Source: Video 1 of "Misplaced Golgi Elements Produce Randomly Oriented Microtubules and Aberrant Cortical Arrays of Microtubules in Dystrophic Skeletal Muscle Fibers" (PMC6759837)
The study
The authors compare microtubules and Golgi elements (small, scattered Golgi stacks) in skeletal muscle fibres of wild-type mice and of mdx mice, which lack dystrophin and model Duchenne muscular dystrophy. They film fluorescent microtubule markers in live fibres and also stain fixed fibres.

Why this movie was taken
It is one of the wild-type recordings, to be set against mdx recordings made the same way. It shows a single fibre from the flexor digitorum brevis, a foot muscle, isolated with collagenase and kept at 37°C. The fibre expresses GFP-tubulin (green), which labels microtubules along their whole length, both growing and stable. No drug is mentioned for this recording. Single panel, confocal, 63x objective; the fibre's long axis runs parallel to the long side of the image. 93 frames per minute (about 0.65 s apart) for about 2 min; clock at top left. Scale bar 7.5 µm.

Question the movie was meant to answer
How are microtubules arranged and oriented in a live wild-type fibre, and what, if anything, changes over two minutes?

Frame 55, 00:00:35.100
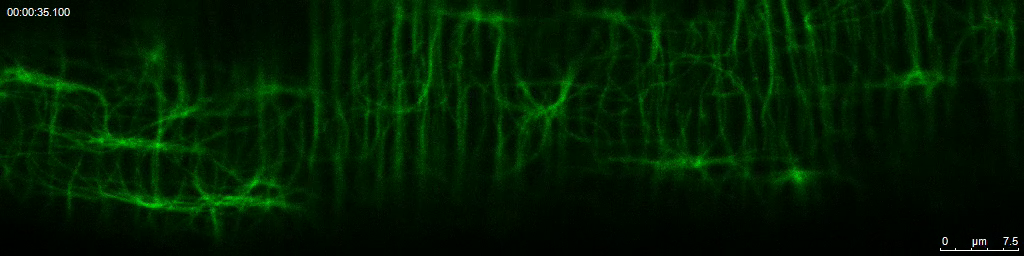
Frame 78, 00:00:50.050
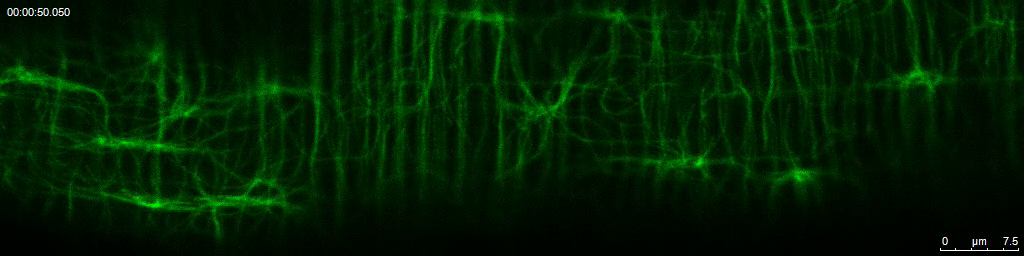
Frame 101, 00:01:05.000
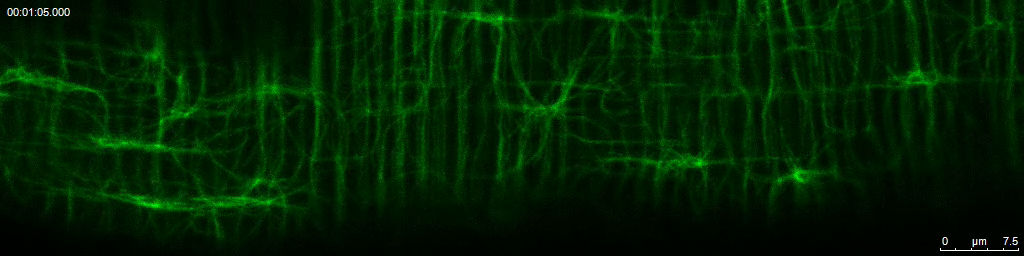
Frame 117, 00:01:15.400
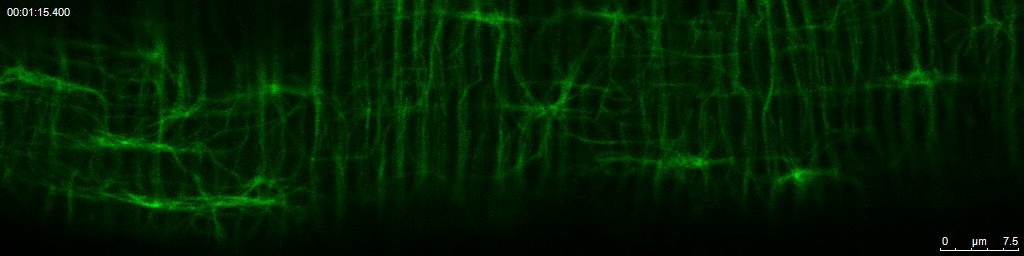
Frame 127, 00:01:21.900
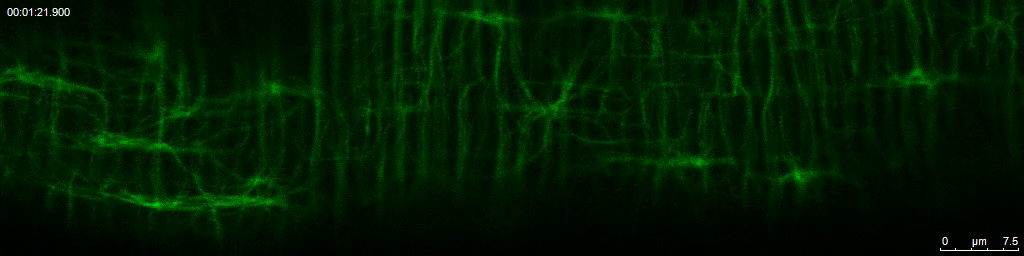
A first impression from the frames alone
A crosslink between two bundles is rewired: the curved strand loses its link to the junction, then the middle bundle bends into a different oblique route. Seen: at the start the curved strand joins the middle bundle at its junction. That link is gone by about 41 s. A faint oblique strand, meeting the bundle roughly 2 µm further back, then lines up with the curved strand's upper end. Between about 65 and 92 s the bundle's bright end turns smoothly into this oblique strand while its straight continuation dims. Inference: a bundle may change partner within a minute by zippering or motor-driven bending, with the side branch capturing microtubules from the bundle. A shared framework would then be plastic at its junctions although its bundles stay put. New polymer growing along the oblique route, or a tilt bringing another layer into view, could look similar.

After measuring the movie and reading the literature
Microtubules regrow along an existing crosslink between bundles
In one living mouse muscle fibre, a microtubule link between two bundles fades while a neighbouring faint link, already in place, brightens in a travelling front, so the bundle seems to bend although nothing is seen to move sideways.

What could not be tested comes first: one focal plane, no polarity or photoactivated marks, no motor inhibition. The cause of this single event (1 of 1, noticed by eye) is therefore inferred.

The first reader saw a crosslink between two longitudinal microtubule bundles change partner: a curved strand lost its link to a junction, then the middle bundle seemed to bend into an oblique route. The appearance is largely right; bending is not supported.

The link does fade. Its normalised signal falls from about 25 to 11 by frames 61-70, some 40 s in, and partly returns after frame 130, as shrinkage and regrowth would give.

The oblique strand was not recruited afterwards. Its middle is faintly visible from the first frames, and its lower end and bundle end fill in later. Its centre stays within one pixel at three heights while its brightness rises. An injected shift of two or four pixels is recovered by the same tracker, one pixel only poorly, so sideways motion above 0.1-0.2 um is excluded in this plane.

Instead, brightening travels. Over the upper micrometre it reaches mid-strand at frame 92 and the bundle at 103, moving towards the bundle at 7.9-9.3 um/min, near the paper's 7.8 um/min growth speed. A simulated simultaneous step gave no lag. Not everything fits: the whole route does not follow one speed (r=0.61), and an earlier brightening came in two jumps at frames 34-37 and 61-64. Pauses, or several microtubules, would explain this. My reading is that microtubules grew up the oblique track and merged into the bundle, opposite to the bundle entering the branch. Lengthwise sliding would look alike.

The straight continuation dims from 42 to 25 but had been at 30 earlier, so it cannot be read as polymer handed over. The bundle's corner rounds by up to two pixels, leaving room for slight zippering. Focus change remains the main other rival, since the whole image dims late.

Segments switching in place were also found in both other wild-type tubulin movies opened (2 of 2), as hand-picked examples, one growing outward from a bundle. The complete sequence was not found again, and mdx was not measured.

The paper states the general rule, dynamic microtubules growing along stable ones, but Fig 2A crops out this corner, and Figs 1 and 4 and Supplementary Figure 1 do not show it. Growth alongside after shallow contact is known in plants. The event is an ordinary example. That link loss prompts reinforcement is not supported, since reinforcement began first.

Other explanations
1. Zippering or motor-driven bending (about 6%): predicts sideways displacement. None above the 1-2 px limit; injected 2 and 4 px shifts are recovered. Against the dismissal: corner rounding of up to 2 px allows very short-range zippering, and zippering that ended out of plane is not excluded.
2. Focus or tilt change (about 9%): global dimming after about frame 120 is real and only one plane exists. A strand tilting into focus could also brighten progressively. Against: the onset is at frames 92-103, before the strongest dimming; the link falls while the oblique rises 25 px away; a second oblique strand stays at x about 212 with similar signal (apart from two frames where the tracker jumped).
3. Growth outward from the bundle: contradicted by the order of the late steps, and the earlier jumps have the same order.
4. A microtubule sliding lengthwise along the track (about 5%): would look the same as growth here; the match to growth speed favours growth but does not exclude it.
5. Drift, bleaching, splices: corrected, normalised, no duplicates.

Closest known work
Nearest opened: PMC6759837 (source). Same: same movie, dynamic microtubules growing along stable ones, tracks forming and shrinking, matching growth speed. Different: this crosslink and its timing are not described. PMC4715342 (opened, passages): in plant cortical arrays an incoming microtubule at a shallow angle turns and grows alongside, making a bundle, or at a steep angle depolymerises or crosses; same growth rule, different organism. PMC6533735 (not opened, abstract opening only): fission yeast microtubules rotate into alignment, a real sideways motion that is not seen here. Oddoux et al. 2013 (WT fibres, growth along pre-existing microtubules): not reachable in the open collection, known only through the source's citations. Left as new: only the details of one event, namely loss of one link and brightening of a neighbour within about a minute.

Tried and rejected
Drift and duplicate check; kymographs along link, oblique and straight routes; row kymographs and montage; ridge tracking; front fits with four windows, independent rows, simultaneous-step null and injected-shift control. Rejected: bundle zippering or bending beyond 1-2 px; first appearance of the oblique strand only after link loss; transfer of polymer from straight to oblique branch, since the straight branch was already 30 at frames 61-70. A first positive control on the right-hand oblique failed because it does not move, and a Video 2 strand shift (297 to 302 to 298 px) may be strand switching, so an injected shift was used. Constant-speed fit of the whole route failed (r=0.61). One paper id opened by a wrong guess was irrelevant; a check was not in the open collection.

